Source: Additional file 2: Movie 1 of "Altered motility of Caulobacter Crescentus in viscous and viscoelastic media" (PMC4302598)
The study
The authors film swarmer cells, the young stage of this bacterium with a single flagellum, of wild-type and pili-lacking strains. They test how adding glycerol (viscous) or long polymers such as polyethylene glycol (viscoelastic) to the medium bears on swimming and on the flagellar motor.

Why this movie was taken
It is one of four clips for the motor-switching measurements, pairing two strains with two media. This one shows wild-type cells (CB15, with pili) in plain peptone yeast extract (PYE) growth medium, without polymer. Cells were synchronized and under 30 minutes old, in a sealed layer about 10 µm thick between slide and coverslip. Imaging is by 20x phase contrast, with no fluorescent marker; cells appear as bright spots on a dark background. Single panel, 125 frames per second (8 ms per frame), about 3 s in all. No clock or scale bar is visible in the frames supplied.

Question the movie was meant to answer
How do individual wild-type cells move in ordinary medium over a few seconds, and does their direction of travel change, and if so when?

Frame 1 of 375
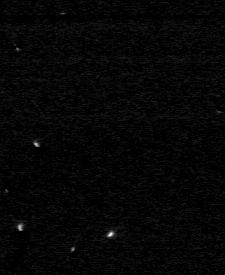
Each spot is probably a single Caulobacter swarmer cell, a curved rod a micron or two long with one flagellum at one pole. Wild-type cells also carry thin pili at that pole. Neither appendage is visible here, so the motor's behaviour must be read from how the cell body travels.

In other work, ion flow through the motor spins a right-handed helical filament: clockwise rotation pushes the cell forward, body first, and counterclockwise rotation pulls it backward, flagellum first, while the body counter-rotates to balance the torque (PMC9568603). With only one filament there is no bundle to fall apart, so a motor switch appears as a sharp reversal of travel, or as a reorienting flick when the flexible hook buckles. This clip samples that switching in ordinary medium, the baseline for the polymer and pili-lacking comparisons.

At the start, about eight cells are thinly scattered, far enough apart that they should swim independently and be tracked individually. Some are bright and slightly elongated, others faint. Depth in the 10 µm layer may contribute, but the film's time average appears to have been subtracted, which dims cells that stay put, so faintness partly marks stationary cells. The elongation hints at body orientation but does not reveal which pole carries the flagellum. A single frame cannot show which cells are swimming, or in which direction their motors turn.

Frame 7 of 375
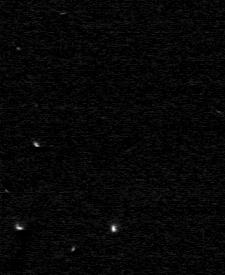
The brightest cell is swimming, so its motor is producing sustained thrust. Over 48 ms it advances smoothly by roughly its own imaged length, with no reversal, which suggests that its motor kept one rotation sense. Its body axis also swings from oblique to nearly upright, either because the path curves or because the curved body wobbles as it counter-rotates against the filament. Whether the flagellum pushes or pulls remains unknown.

The bright cell in the lower left turns without travelling. It swings roughly 60° or more in one direction, with one end moving much further than the other. Thermal rotation of a micron-sized rod would probably give only tens of degrees of undirected jitter in this time, so motor torque is the better explanation. The cell is probably held near one end by a surface, perhaps through its pole, though attachment itself is not visible.

The other cells show little displacement. They are not swimming appreciably in the plane, but 48 ms is too short to tell stuck cells from idle, drifting ones.

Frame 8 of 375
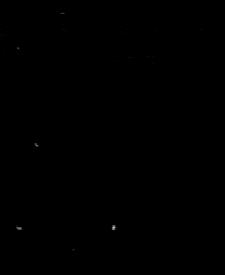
No cell clearly changes course in these 8 ms. The brightest swimmer stays within a small fraction of its body length of its last position, as expected if it continues at its earlier pace, so this step cannot show whether its motor kept or switched its rotation sense. In other work, Caulobacter motors turn at a few hundred revolutions per second, so the filament could complete a couple of turns between these frames while the body barely advances. Detecting a reversal therefore requires displacement followed over several frames.

The lower-left cell stays in place with much the same orientation. Its apparent loss of a bent end is not reliable evidence of further turning, because all the cells and the background dim together in an imaging or compression change. For the same reason, the faint cells that vanish at the edges need not have swum away or changed depth.

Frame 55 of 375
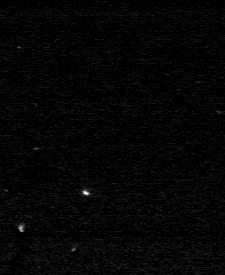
The bright swimmer's motor keeps pushing or pulling without a break: the cell covers roughly one imaged body length every 60 ms throughout this 376 ms, with no visible pause or reversal. Its heading bends by about 75–80° in all, most of it in the first 0.15 s, and the body axis turns with it, favouring a curved path over simple body wobble as the cause of the earlier swing. In other work, drag near glass makes cells circle as body and filament counter-rotate. That, rotational Brownian motion, or both could bend this path; a flick is unlikely because the turn is smooth and the cell never slows.

The lower-left cell keeps rotating in place, its axis advancing in one direction through roughly 0.8 of a turn, about two turns per second. This strengthens the case for a surface-held cell, possibly tethered by its flagellum, with its motor driving the body against high drag. No switch is evident. The remaining cells mostly hold position; one above the swimmer's level shifts by about half a body length, turns slowly by some 40° and fades to about half its brightness, with no clear sign of propulsion.

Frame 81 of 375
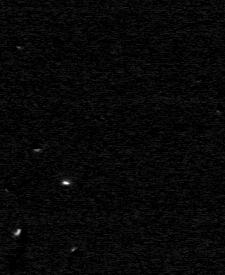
The bright swimmer's motor still shows no switch. Over these 208 ms the cell advances about two and a half imaged body lengths in even steps, slightly slower than before, extending one uninterrupted run to about 0.64 s. Its path is now nearly straight, so the earlier bend was not a steady circle. Rotational Brownian motion, or a changing distance from the glass, could explain that better than constant wall-driven circling. The body axis rocks slightly around its heading, probably as the curved body counter-rotates against the filament.

The lower-left cell's crescent shape, which in Caulobacter depends on crescentin, shows clearly as it sweeps about 130–140° counterclockwise in view. It never turns back and its centre shifts, as expected for rotation about an off-centre anchor. The roughly two turns per second persists, favouring sustained motor torque, though the view cannot reveal the motor's own rotation sense. The cell above the swimmer drifts slightly and brightens, probably through a small depth change.

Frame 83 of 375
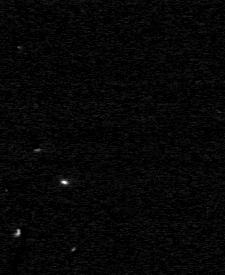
The bright swimmer's motor keeps delivering thrust in the same sense. In 16 ms the cell advances about a fifth of its imaged length along its existing heading, in two similar small steps, matching its recent pace and extending the unreversed run to about 0.66 s. Its axis tilts only a few degrees off its heading, consistent with the earlier rocking and too little for a flick.

The lower-left cell also continues turning the same way. The free-looking arm of its crescent swings roughly 10–20° counterclockwise in view while the other end stays nearly in place. That fits about two turns per second, though so small an angle could not by itself be told from thermal jitter. It adds to the sustained one-way rotation already seen, so a motor working against an anchor remains the likeliest cause. The other cells hold position; their flicker follows a brief dimming of the whole image.

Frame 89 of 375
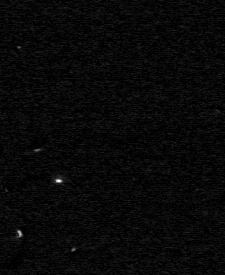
The bright swimmer's motor still holds one rotation sense. The cell covers about 0.7 of its imaged length in 48 ms along the same nearly straight path, taking the unreversed run to about 0.70 s. Its body axis rocks repeatedly, tilting and flattening by roughly 10–25° without the path turning with it. That is probably the curved body rolling or wobbling as it counter-rotates to balance filament torque, and a flick would instead have redirected the run. The tilt returns every two or three frames, which would suggest a few tens of cycles per second. At 125 frames per second, though, that rate may be aliased, and compression may exaggerate the tilt.

The lower-left cell sweeps another 35–50° counterclockwise in view, frame after frame in the same sense, and its centre moves sideways as its crescent swings round. This keeps pace with about two turns per second, so steady motor torque about an off-centre anchor remains likeliest, with no switch. The other cells hold position, showing no detectable propulsion.

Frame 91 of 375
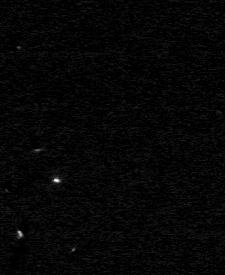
The bright swimmer's motor keeps the same rotation sense. In 16 ms the cell advances about a fifth of its imaged length along its established heading, matching its recent pace and taking the unreversed run to about 0.72 s. Its body tilts by roughly 10–15° while the path barely deviates, which fits the continuing wobble of a curved body counter-rotating against its filament. A motor switch would have sent it back along its track, and a flick would have redirected the path.

The lower-left cell stays at its site and changes orientation too little to measure its turning. At about two turns per second only some 11° would be expected, and its crescent outline changes by a similar amount as the whole image briefly dims and recovers. This step therefore neither confirms continued rotation nor shows a switch. The other cells hold position, with no detectable propulsion.

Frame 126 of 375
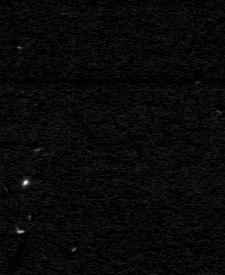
The bright swimmer's motor holds the same rotation sense, taking its unreversed run to about 1.0 s. The cell advances roughly three and a half imaged lengths in 280 ms, in even steps at its recent pace, so thrust is steady. Its nearly straight path bends gradually by about 35–40° in the second half, with no pause or backtracking. The body axis turns the same way but further, ending tilted by some 25° off the heading, perhaps because wobble adds to the turn. Nearby glass or rotational Brownian motion could steer it this way; a hook-buckling flick should redirect the cell much more abruptly.

The lower-left crescent sweeps about two thirds of a turn counterclockwise in view, its convex side passing from right through top and left to nearly the bottom. That again gives about two turns per second with no visible reversal, favouring sustained motor torque. Its long axis points roughly outward from the small loop its centre traces, like an arm swung about a point near one end. A cell swimming in tight circles would instead lie along the loop, so a tether is the better reading.

A faint object becomes visible above this cell and then stays put. It is probably a cell drifting into focus or clearing the compression threshold, with no sign of propulsion.

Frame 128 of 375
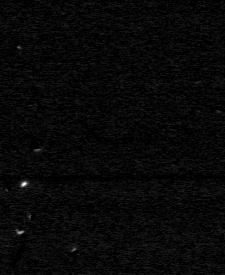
The bright swimmer's motor keeps its rotation sense, extending the unreversed run to about 1.02 s. The cell advances about a quarter of its imaged length in 16 ms, down and to the left along its recently bent path, with no pause or backtracking. Its body axis swings back by roughly 15-20° towards, and perhaps slightly past, its heading. The tilt at the end of the last interval was therefore probably mostly wobble, as the curved body counter-rotates against the filament, and not a lasting reorientation or the start of a flick.

The lower-left cell stays at its site while the right arm of its crescent lifts by some 10-20° and its convex side faces more nearly downward. This small counterclockwise turn fits about two turns per second, though thermal jitter or the brief dimming of the image could account for so small a change. The other cells, including the faint one above it, hold position with no detectable propulsion.

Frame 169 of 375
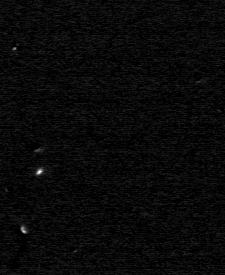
The bright swimmer's motor switches rotation sense, giving the movie's first clear reversal. The cell keeps travelling down and left until about frame 141 (roughly 1.1 s), then goes back up and right close to its old track, without a resolvable pause. The turn is essentially 180°, and its body never swings end for end, so the thrust flipped while the cell kept its orientation. Its return is about a fifth faster than the end of the first run, though a changed depth or tilt could contribute.

The cell shows no flick. In other work, Caulobacter reverses on push-to-pull switches and flicks on pull-to-push ones, when compression buckles the hook (PMC8175578, PMC7568532). The long first run was therefore probably flagellum-pushed, and the filament now probably pulls.

The lower-left crescent sweeps roughly three quarters of a turn or slightly more counterclockwise in view. Its motor shows no switch, as expected for independently switching cells. The upper-left cell, still until now, starts turning at about the time the swimmer reverses: from about frame 145 its bright end sweeps counterclockwise through some two thirds of a turn about a fixed point. Its motor has probably begun to turn a body held at the glass, or its free end has come loose. The faint object above the crescent fades, probably by losing focus.

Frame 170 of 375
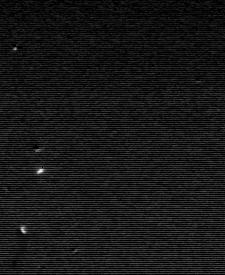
The bright swimmer's motor probably keeps the rotation sense it adopted at the reversal. In 8 ms the cell shifts only about a tenth of its imaged length, up and right along its return path. That is about what its recent pace predicts, with no sign of a second switch, but so small a step could not by itself rule one out. Its body axis flattens by perhaps 10–15° without the path visibly turning. This fits the curved body's continuing wobble as it counter-rotates against the filament, though a striping artefact across this frame distorts cell outlines and could account for part of the tilt.

The lower-left crescent keeps its place and nearly the same orientation. At about two turns per second it should turn only some 6°, too little to resolve here, so the frame neither confirms continued rotation nor indicates that its motor stopped. The upper-left cell likewise turns too little in 8 ms to judge. The remaining cells hold position, with no detectable propulsion.

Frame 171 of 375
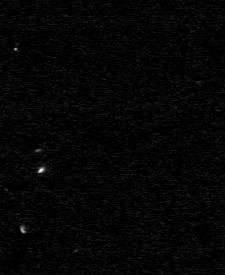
The bright swimmer's motor keeps the rotation sense it took up at the reversal, so the return run has now lasted about 0.24 s. In 8 ms the cell moves up and right by roughly 0.1–0.2 of its imaged length, along the same line as the previous small step. Two successive steps in this direction make an immediate second switch unlikely, but the apparent difference in step size is too small to count as a change in speed. Its body axis steepens again by perhaps 5–10° with no turn in the path. The flattening one frame earlier was therefore brief, and came from wobble of the counter-rotating body or from the striping that has now cleared, with no sign of a flick.

The lower-left crescent keeps its place and nearly its orientation, as expected for a turn of only some 6°, so its motor state cannot be judged here, and neither can that of the turning upper-left cell. The remaining cells show no detectable propulsion.

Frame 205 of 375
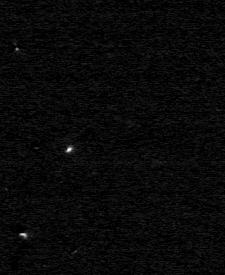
The bright swimmer's motor holds its reversed rotation sense, so the second run now lasts about 0.5 s. The cell travels up and right by about four imaged lengths in 272 ms without pausing or backtracking, roughly a tenth faster than its average on the first run. Its path flattens by some 15° and then steepens again. The body axis dips the same way and recovers, as wobble and gentle steering would produce; a flick would have left a lasting redirection. If the filament is now pulling, as the reversal suggested, it sustains steady thrust in that mode too.

The lower-left crescent turns about 0.6 of a revolution counterclockwise in view, its convex side passing from left through bottom and right to the top. This is still roughly two turns per second, with no switch.

The upper-left cell's bright end goes once around its fixed point, counterclockwise in view, in just over a quarter of a second. A full, even turn at about four per second is far too regular for thermal tilting, so this is probably a second held cell being turned by its own motor, about twice as fast as the crescent. The cell above the swimmer's track fades in place, probably losing focus.

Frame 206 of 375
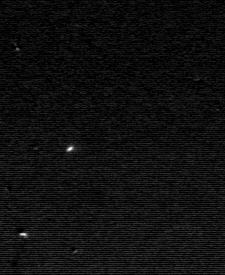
The bright swimmer's motor probably keeps its reversed rotation sense, though 8 ms is too short to show this alone. The cell shifts up and right by roughly a tenth of its imaged length, along its return path and about as far as its recent pace predicts. Its body axis stays oblique and close to its heading, with no sign of a second switch or a flick.

The lower-left crescent stays at its site, but its drooping right end looks flatter and its outline straighter. At about two turns per second it should turn only some 6°, and horizontal striping across this frame blurs cell outlines, so the change reveals neither a roll of the curved body nor a change in its motor.

The other cells hold position. A faint streak near the right edge appears together with the striping, so it need not be a cell that has just swum or drifted into focus.

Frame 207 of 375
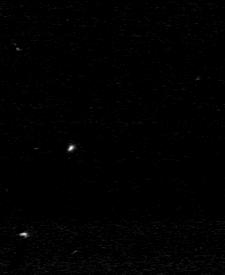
The bright swimmer's motor probably keeps its reversed rotation sense, taking the return run to about 0.53 s. The cell moves up and right by 0.1–0.2 of its imaged length, in line with the previous small step, so thrust apparently continues without a second switch. Its body axis steepens by perhaps 10–15° while the path barely turns. That resembles the earlier wobble of the counter-rotating curved body, but loss of the striping also changes the outline, and one frame cannot show a lasting reorientation or a flick.

The lower-left crescent's drooping right end reappears as the striping clears, so its straighter outline one frame ago was an imaging effect. Its site and orientation otherwise hold, as expected for a turn of only some 6°, leaving its motor state unreadable here.

The faint streak near the right edge persists as a compact spot without the striping, so it is more likely a dim cell than I suggested. It shows no detectable propulsion, nor do the other faint cells.

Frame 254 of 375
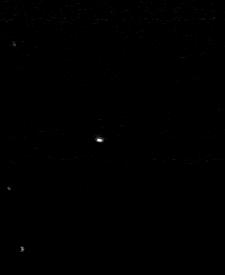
The bright swimmer's motor switches a second time at about 1.88 s, ending a return run of roughly 0.76 s, and this time the cell flicks. It travels steadily up and right until about frame 235, backs down its own track by a fraction of a body length for some 30 ms, then turns down and away to the right, regaining its former pace. Its body axis swings counterclockwise from oblique through upright to the opposite slant within about 50 ms, then settles nearly flat. Followed through that swing, the end that had trailed on the return run now leads. The motor therefore reversed and the body was thrown round by roughly 110–120°, as expected for a pull-to-push switch that buckles the hook, which supports the earlier guess of a pushed first run. Simple deflection by the glass would have kept the same end in front.

The lower-left crescent stops its counterclockwise turning at about 1.68 s. It swings back clockwise by roughly 70–90° within some 50 ms, its convex side ending on the right, and then glides downward about one and a half lengths at about 0.4 of the swimmer's speed. Its motor probably switched too and freed the cell from its weak tether. The convex side stays rightward throughout the glide, so the body is not visibly rolling and probably rubs along the glass.

The upper-left cell keeps turning counterclockwise, about one and a half turns in this interval, with no switch.

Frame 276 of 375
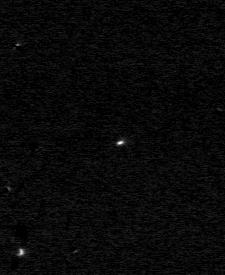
The bright swimmer's motor keeps the rotation sense it adopted after the flick, so this third run has lasted about 0.3 s. The cell covers some two and a half imaged lengths in 176 ms at an even pace. It heads right and slightly down, then slightly up, and its body axis turns the same way. This gradual bend of about 30° resembles the earlier steering by nearby glass or rotational Brownian motion and is too slow for a flick.

The lower-left crescent's glide nearly stops for about 0.1 s and then picks up again: it shifts less than half a length, mostly late, with its convex side still rightward. Its motor may have paused, or the cell may have caught briefly on glass, perhaps by its pili.

The upper-left cell's bright end sweeps on through about 0.8 of a turn in the same counterclockwise sense, at its steady four turns per second, so its motor shows no switch. The remaining faint cells show no detectable propulsion.

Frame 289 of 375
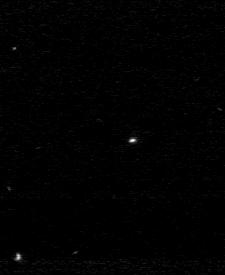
The bright swimmer's motor keeps its rotation sense, taking the third run to about 0.4 s. The cell covers roughly 1.4 imaged lengths in 104 ms at its recent pace, right and slightly up. Its body axis dips towards horizontal and tilts back without redirecting the path, again fitting counter-rotation wobble and not a flick.

The lower-left crescent resumes its glide. It moves down and slightly left by about 0.6 of its length in steady steps, at a little under half the swimmer's speed, with its convex side still rightward. Such directed travel suggests renewed motor thrust, perhaps slowed by nearby glass. The near-stop was therefore brief, and lasting capture by pili is unlikely.

The upper-left cell's bright end sweeps over the top, left and down, nearly another half turn counterclockwise at its unchanged rate. Motor torque on a held body remains the likeliest cause. The remaining faint cells show no detectable propulsion.

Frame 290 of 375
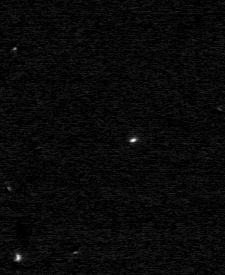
The bright swimmer's motor probably keeps the rotation sense of the third run, now about 0.4 s old, although 8 ms cannot show this alone. The cell shifts right and very slightly up by roughly a tenth of its imaged length, as its recent pace predicts. Its body axis steepens by perhaps 5–10° with no turn in the path, which is within the earlier wobble of the counter-rotating body and gives no sign of a switch or a flick.

The lower-left crescent may edge downward, in line with its slow glide, with its convex side still rightward, but the shift is too small to confirm thrust. The upper-left cell barely moves, so this step does not test whether a motor drives its turning. The faintest cells are lost as background grain rises across the whole image, so they need not have swum away or changed depth.

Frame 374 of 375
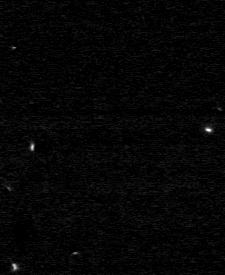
The bright swimmer's motor keeps its third rotation sense to the end, taking this run to about 1.1 s. The cell travels roughly nine imaged lengths in 672 ms and never backtracks. It climbs rightward until about 2.6 s, then slows slightly and dims for some 60 ms while its heading bends down by about 40° over 0.1–0.2 s, and it finishes nearly level. The body axis tips through horizontal with the path and the same end keeps leading, so this is steering, probably by a depth change or nearby glass, and not a switch. If the second switch was pull-to-push, this is a flagellum-pushed run, about as long as the first.

The faint mid-left cell, close to the same spot since the first frame, starts turning in place at about 2.65 s. It brightens several-fold and its axis sweeps clockwise through about 1.3 turns at four turns per second, so motor torque probably drives a held body that has tilted into view. It turns opposite to the upper-left cell, which makes almost three more counterclockwise turns at about the same rate. The two motors may run in opposite senses, but the direction in view also depends on which glass holds each cell.

The lower-left crescent moves only about one length further down and left, convex side still rightward. Its glide comes in bursts: it halts at about 2.45 s, creeps on briefly from 2.6 s and stops by 2.75 s, without reversing or circling. Drag or repeated sticking to the glass, perhaps by pili, could cause this. The other faint cells remain near their sites.

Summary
Each swarmer cell swims with a single polar flagellum, so when its motor switches, thrust reverses along the body axis. One bright cell shows this. It swam smoothly, with gentle bends, until about 1.1 s, then reversed without turning end for end and retraced close to its track. At about 1.88 s it backed up briefly, swung its body round by more than 100° within some 50 ms and left with its other end leading, on a run it held to the end at 3 s. The likeliest sequence is push, pull, push, though the flagellum is never visible.

Three other cells turned in place, probably held at the glass and driven by their own motors. The lower-left crescent turned counterclockwise in view at about two turns per second until about 1.68 s, then swung back and glided away in bursts. The upper-left cell lay still until about 1.15 s, then turned counterclockwise at about four turns per second to the end. The mid-left cell began turning clockwise, also at about four per second, near 2.65 s. It was there from the start and did not swim in. The remaining cells stayed near their sites.

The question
The movie answers this for one free swimmer, which changes direction of travel twice. The first change, near frame 141 (about 1.1 s), is a straight reversal. The second, near frame 236 (about 1.88 s), is a reversal followed at once by a flick: the cell backs up for about 30 ms before its body swings through upright and a different end leads. Simple deflection by glass would not exchange the leading end. The runs last at least 1.1 s, about 0.76 s, and at least 1.1 s, the outer two cut off by the recording. A bend of about 40° near 2.65 s involves no reversal. In other work, swarmer motor states most often last about 1 s (PMC7568532), so these runs are ordinary. One swimmer cannot give a switching rate.

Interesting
1. The swimmer retraced at one change and flicked at the next. In other work, reversals follow push-to-pull switches and near-right-angle flicks follow pull-to-push ones (PMC8175578), so one full run-reverse-flick cycle seems to be caught here. I am fairly confident. Labelling the filament and filming many cells would test it.

2. The crescent turned like an arm about a point near one end, then swung back and glided off when its turning reversed. A motor switch may free a weakly tethered cell, and the halting, non-rolling glide suggests it still rubbed on the glass. The clip of pili-lacking cells in the same medium shows two free swimmers and no cell turning in place, which would fit pili holding cells, but single clips prove little. I am confident of the change but not the mechanism. Imaging in TIRF with labelled flagella and pili, and comparing pili-lacking and switch-locked mutants, would separate these.

3. The swimmer's body rocked by 10–25° without its path turning, most strongly at about 40–50 cycles per second on the first and third runs and more weakly on the return. In other work, free swarmer bodies spin at roughly 30–65 turns per second (PMC7568532), so the curved body probably wobbles as it counter-rotates, which could report motor load. I am confident of the rocking and fairly sure of its rate, though it lies near the limit of the frame rate. Uncompressed filming near 1,000 frames per second, including crescentin mutants, would test it.

